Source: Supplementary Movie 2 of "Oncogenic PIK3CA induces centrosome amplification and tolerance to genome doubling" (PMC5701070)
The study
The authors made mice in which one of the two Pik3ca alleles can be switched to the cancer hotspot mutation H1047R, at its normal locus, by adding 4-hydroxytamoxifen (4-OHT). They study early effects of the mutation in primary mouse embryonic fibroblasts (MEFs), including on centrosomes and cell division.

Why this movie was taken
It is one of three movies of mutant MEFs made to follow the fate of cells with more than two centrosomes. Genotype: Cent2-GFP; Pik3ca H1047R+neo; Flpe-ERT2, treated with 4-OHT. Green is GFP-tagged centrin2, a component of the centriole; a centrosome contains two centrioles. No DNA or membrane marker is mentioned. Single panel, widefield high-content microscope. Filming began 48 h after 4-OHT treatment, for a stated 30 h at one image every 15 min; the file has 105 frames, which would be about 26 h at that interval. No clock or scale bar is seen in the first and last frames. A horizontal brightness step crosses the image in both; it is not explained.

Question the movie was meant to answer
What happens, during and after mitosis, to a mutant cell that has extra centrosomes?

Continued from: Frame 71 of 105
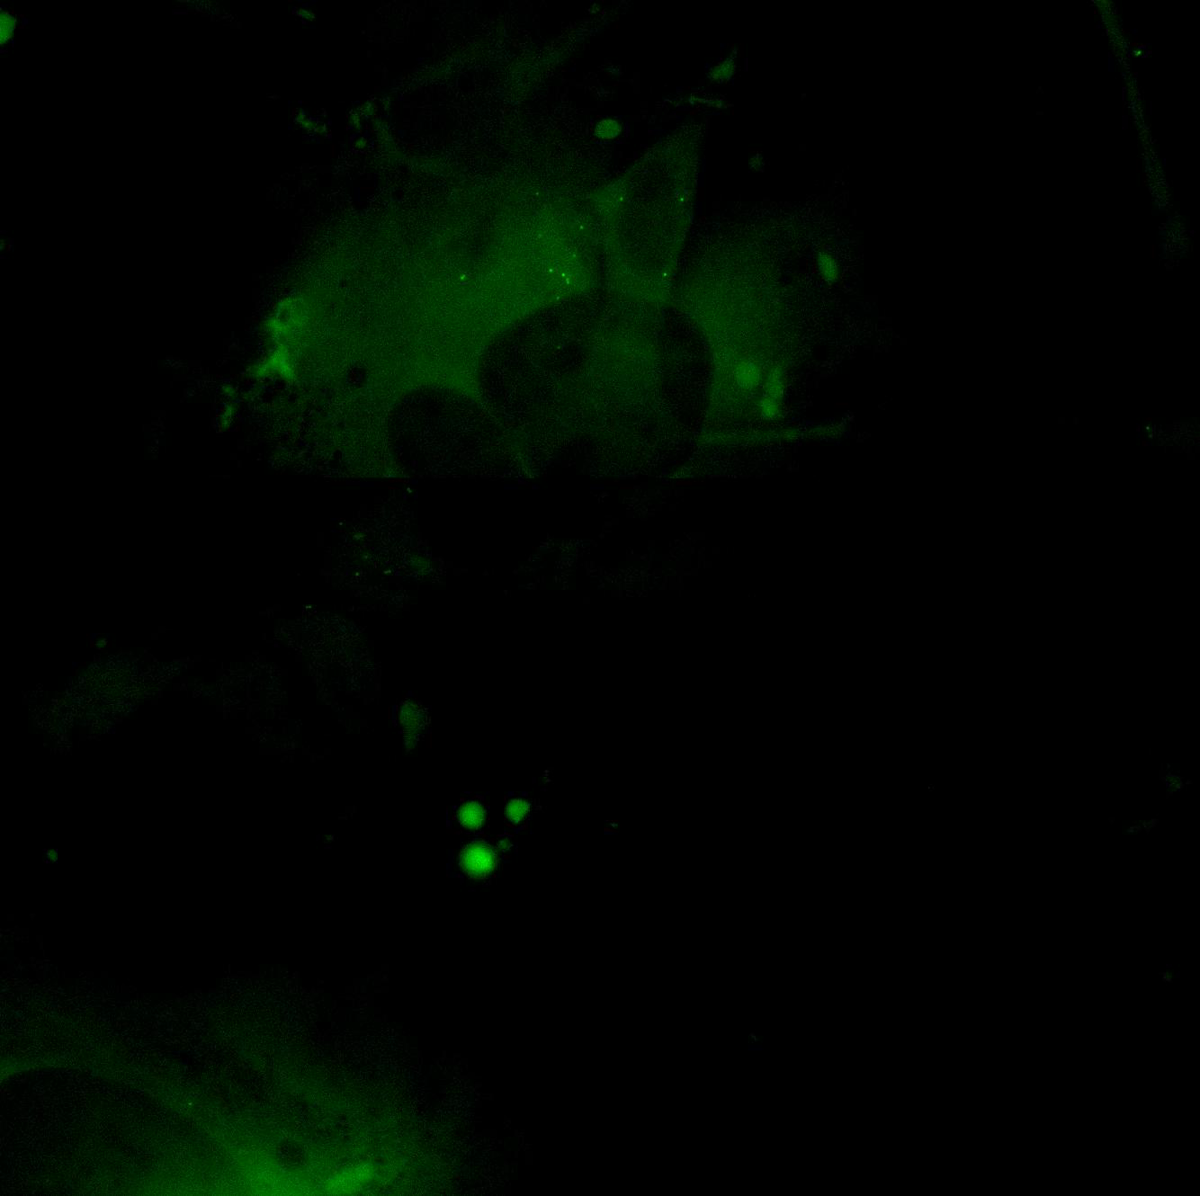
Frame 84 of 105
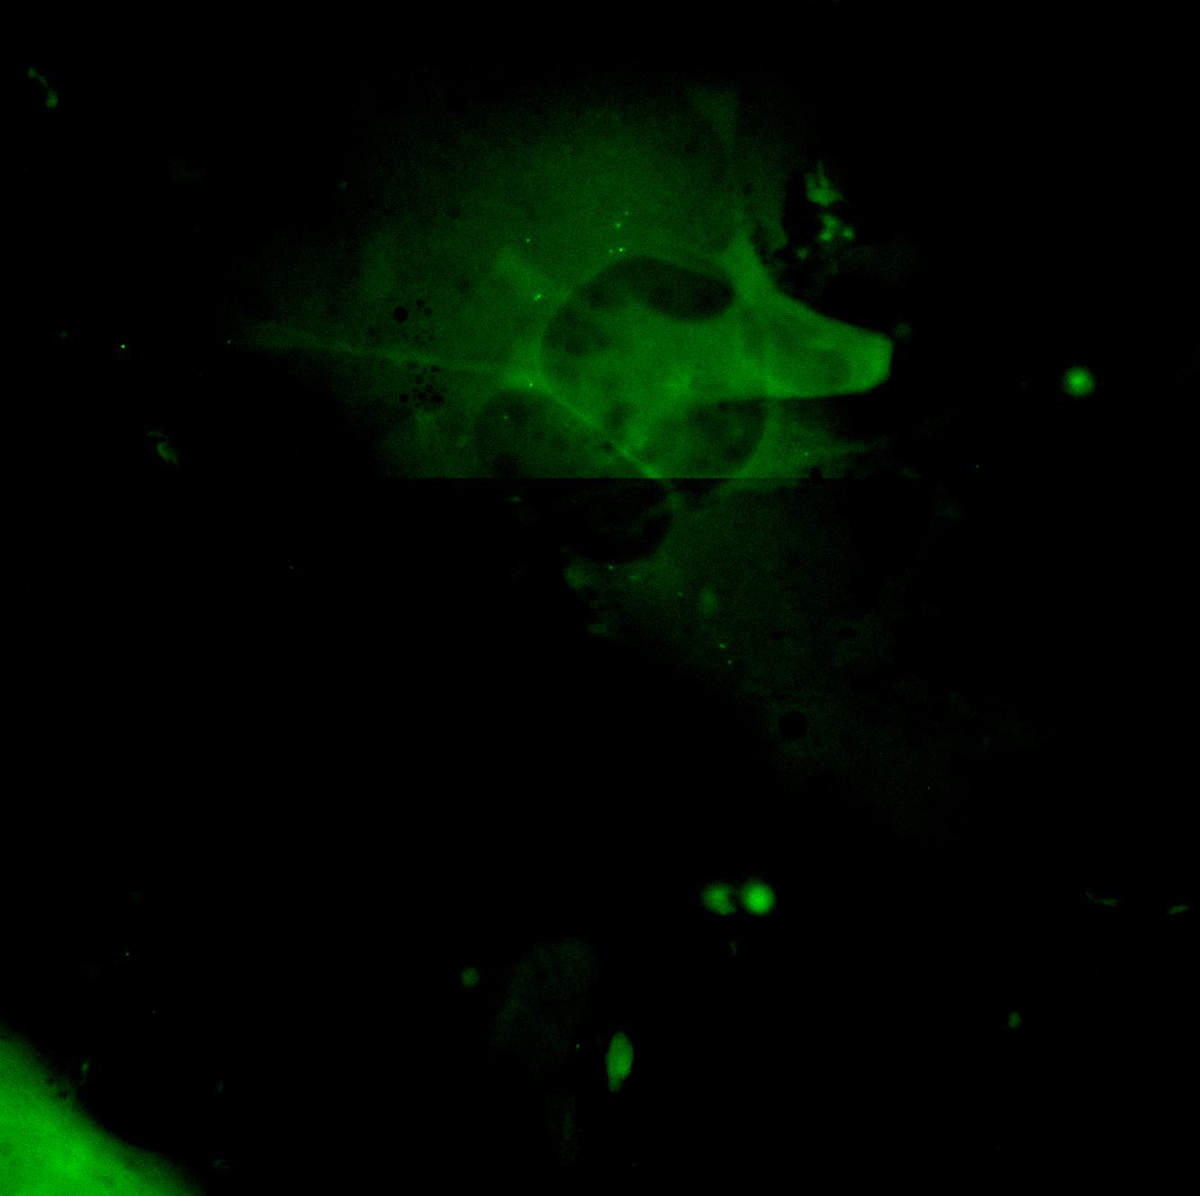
The upper daughter remains alive in interphase with its abnormal nuclei, showing that this mitotic error has become a lasting cell state. Over about 3 h 15 min, the same cytoplasmic strand divides its large nucleus from the lobed body. As the cell shifts, another rounded GFP-poor profile emerges beyond the brightness step. It may be the rest of the lobed body or a third sealed nucleus; without DNA label, I cannot tell.

Its centrin2 puncta stay scattered, with small groups at several points around the nuclei instead of one compact centrosome, so no lasting regathering has occurred. Those farther out in the triangular extension may belong to an overlapping cell.

A bright, probably thicker neighbour reaches this daughter with a long process, then slides across the large nucleus within about 30 min. The new dark windows there are probably uncovered nucleus, not fresh fragmentation or envelope breakdown.

The lower daughter's nucleus has left the field. Late brightening at its former edge could be rounding or an overlapping cell, so its fate is now unknown.

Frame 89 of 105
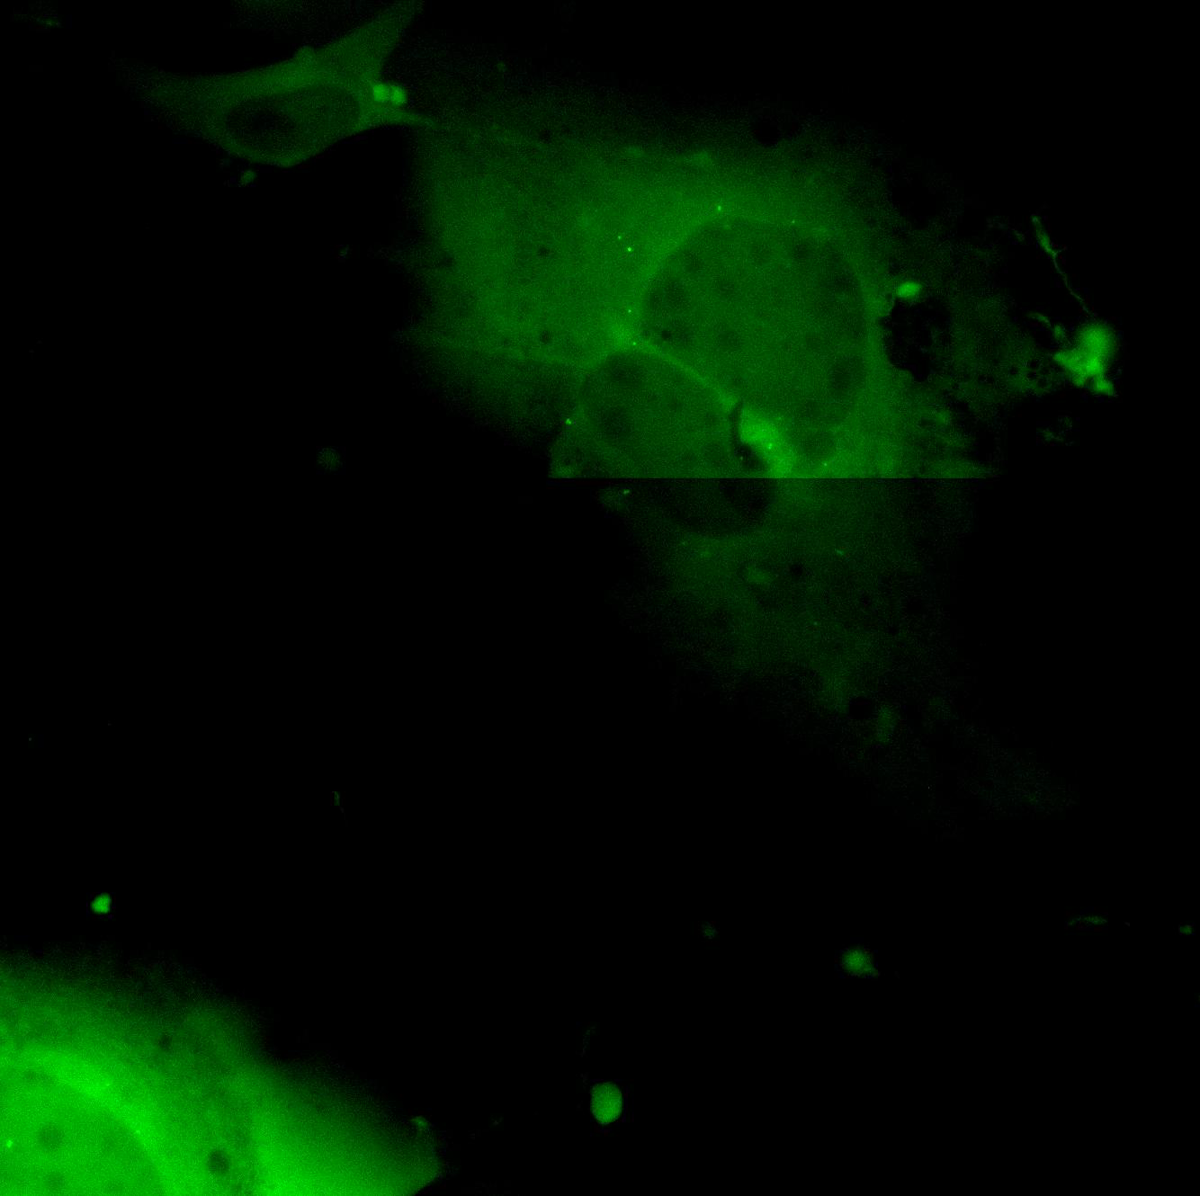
The upper daughter stays in interphase with an abnormal, divided nucleus, now seen clearly because the neighbour has crawled off it. Over about 1 h 15 min the large body emerges intact and smooth, dotted with GFP-poor nucleoli or chromocentres, confirming that the dark windows were uncovered nucleus. The same cytoplasmic strand separates it from the second body, which now seems to continue across the brightness step. The extra profile I thought might be a third nucleus is therefore more likely part of this second one.

A dark cleft beside a bright patch appears where the two bodies meet. It could be a vacuole, a gap beside folded cytoplasm, or material left by the neighbour. The cell shifts away from its drawn-in margin, carrying both nuclei, while its centrin2 puncta remain scattered.

A bright cell spreads in where the lower daughter left. Its bordered nucleus argues for interphase rather than mitotic rounding. Although only part of that nucleus is in view, it is already wider than any whole neighbouring nucleus. That favours the returning lower daughter, but its much stronger signal leaves the identity unproven.

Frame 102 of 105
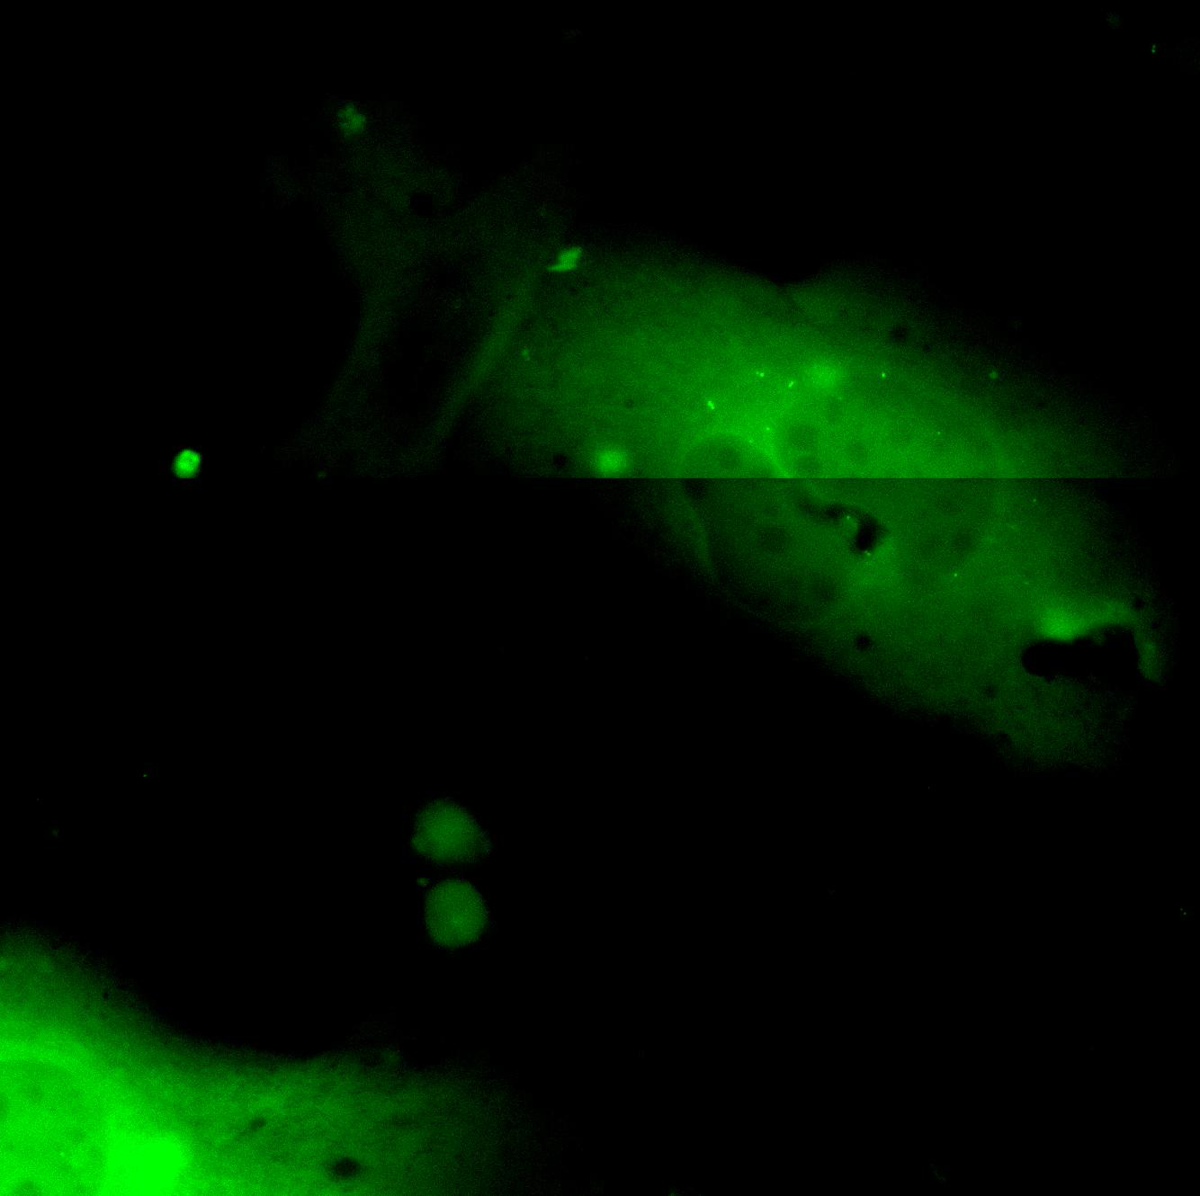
The upper daughter stays alive in interphase for about 3 h 15 min more, with two nuclei in one cytoplasm. As it shifts, the second nucleus shows a continuous oval outline across the brightness step, so the earlier "third nucleus" was most likely part of this one. The larger nucleus ends with a fainter border but keeps its GFP-poor spots. That fits thicker cytoplasm above it better than envelope breakdown.

The cell withdraws its broad, dim lower extension and becomes compact and elongated, probably by myosin contraction. The dark cleft travels with the nuclei for hours, favouring a vacuole or enclosed gap over material left by the neighbour. A larger opening near the edge forms from a vesicle-rich region, perhaps by vacuole fusion or cytoplasm closing around a gap.

Several centrin2 puncta gather loosely beside the nuclear junction, while others remain on the far side and near the cleft, so the extra centrosomes are only partly regrouped.

The cell at the lower daughter's exit remains spread with a large, bordered nucleus, and early in this interval, before a small neighbour crawls over it, about six centrin2 puncta lie beside that nucleus. Extra puncta and a large nucleus make it probably the lower daughter, still in interphase, though tracking was interrupted.

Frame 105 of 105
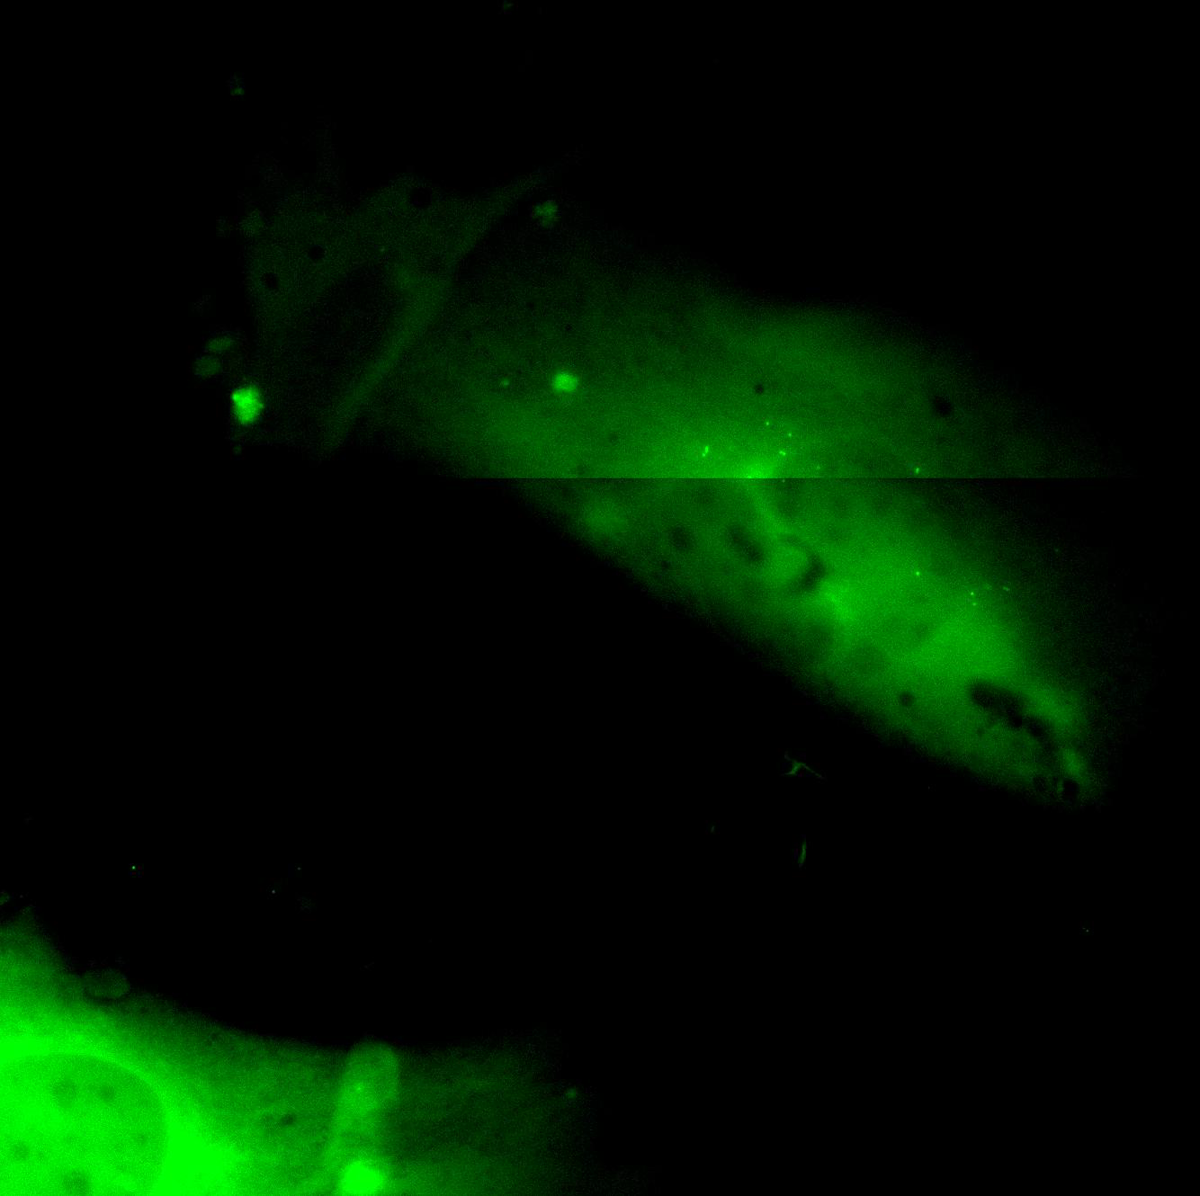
The upper daughter ends the movie alive and still in interphase, contracting into a narrower, probably thicker cell. Over about 45 min its lower edge draws inward. Its nuclear borders fade as centrin2-GFP signal builds over them, but the bright strand between the two nuclei and the GFP-poor spots persist, which favours overlying cytoplasm over envelope breakdown. Similar compaction preceded the first mitosis, so an approaching second one cannot be excluded.

The cleft between the nuclei shrinks to a crescent around a rounded plug of cytoplasm, and the opening near the cell edge narrows to a slit, so both are deformable spaces, probably squeezed by contraction. The extra centrosomes remain divided: one loose centrin2 group sits at the nuclear junction, another beyond the larger nucleus.

Overall, a probably polyploid cell with extra centrosomes went through an abnormal, probably multipolar division that left at least one viable binucleate daughter with extra centrosomes. The other large daughter probably survives at the edge of the field; the small product's fate is unknown. Spindle poles were never resolved, and one cell without a control cannot show that H1047R caused this.

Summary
This Pik3ca H1047R fibroblast begins with more centrin2-GFP puncta than the normal two to four, probably extra centrioles; 13–16 are resolved at frame 23. Its nucleus covers about six times the area of a neighbour's, so it was probably already polyploid. During 11 h of interphase the puncta repeatedly pack together and disperse around the nucleus, probably moved by microtubule motors, without settling into two poles. At about 11.5 h (frame 47, nominal 15-min intervals), centrin2-GFP floods the nuclear region of the rounding cell, most likely as the nuclear envelope breaks down. Puncta then lie on opposite sides, with stragglers. The body thickens and retracts by about 12.25 h, constricts at 12.5 h and re-spreads as three bodies by 12.75 h. By 13.25 h nuclei have re-formed: one in the lower daughter and at least two GFP-poor nuclear bodies in the upper, both cells carrying extra puncta. The small third body shows no nucleus even when thin. The upper daughter remains alive, apparently binucleate and in interphase to 26 h; the lower leaves the field after about 17.5 h and probably returns at its edge.

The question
The movie answers partly. The mutant cell with extra centrosomes enters mitosis and completes a division into living cells, as its caption ("efficient mitosis and cell division") says, but the outcome is abnormal. Puncta are unclustered at entry (frame 47), and three bodies emerge (frames 51–53), consistent with a multipolar spindle; the two companion movies show mutant cells splitting into two. Saturation hides the poles, and DNA is unlabelled, so multipolarity and chromosome missegregation are inferred. Both large daughters inherit extra centrosomes (frames 54–58). One becomes apparently binucleate and survives about 13 h without dividing again; the other is followed surely only to about frame 71. The small body's fate is unknown. One cell without a control cannot show that H1047R caused the defect, and earlier genome doubling, which occurs spontaneously in cultured MEFs, mostly by failed cytokinesis [PMC13147676], could explain both the large nucleus and the extra centrosomes.

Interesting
First, the extra centrosomes cluster and disperse reversibly before mitosis (frames 23–41). Motors may fail to hold them together, favouring several poles. The movement is clear; the cause is a guess. Multipolar mitosis was rare (about 1%) in drug-induced tetraploid MEFs with normal p53 but common without it [PMC3208627], so this cell may carry more centrosomes than clustering can handle. Label γ-tubulin and microtubules, inhibit dynein or kinesin-5, and compare wild-type cells.

Second, the sister nuclei differ: one large oval against two bodies in one cytoplasm (frame 58). Two poles may have shared one daughter after a furrow failed or regressed, while another furrow cut off a probably nucleus-free fragment. I am fairly confident of two nuclei, less so of their origin. H2B and tubulin reporters with confocal imaging would show it; DNA measurement would give ploidy before and after.

Third, fine lines cross the nucleus, straighten and vanish as centrin2-GFP floods in (frames 41–47). They could be envelope grooves drawn by microtubules or actin before breakdown. Confidence is moderate to low, since overlying cytoplasm could look similar. A lamin or nuclear-pore reporter with brief nocodazole or dynein inhibition would test this.

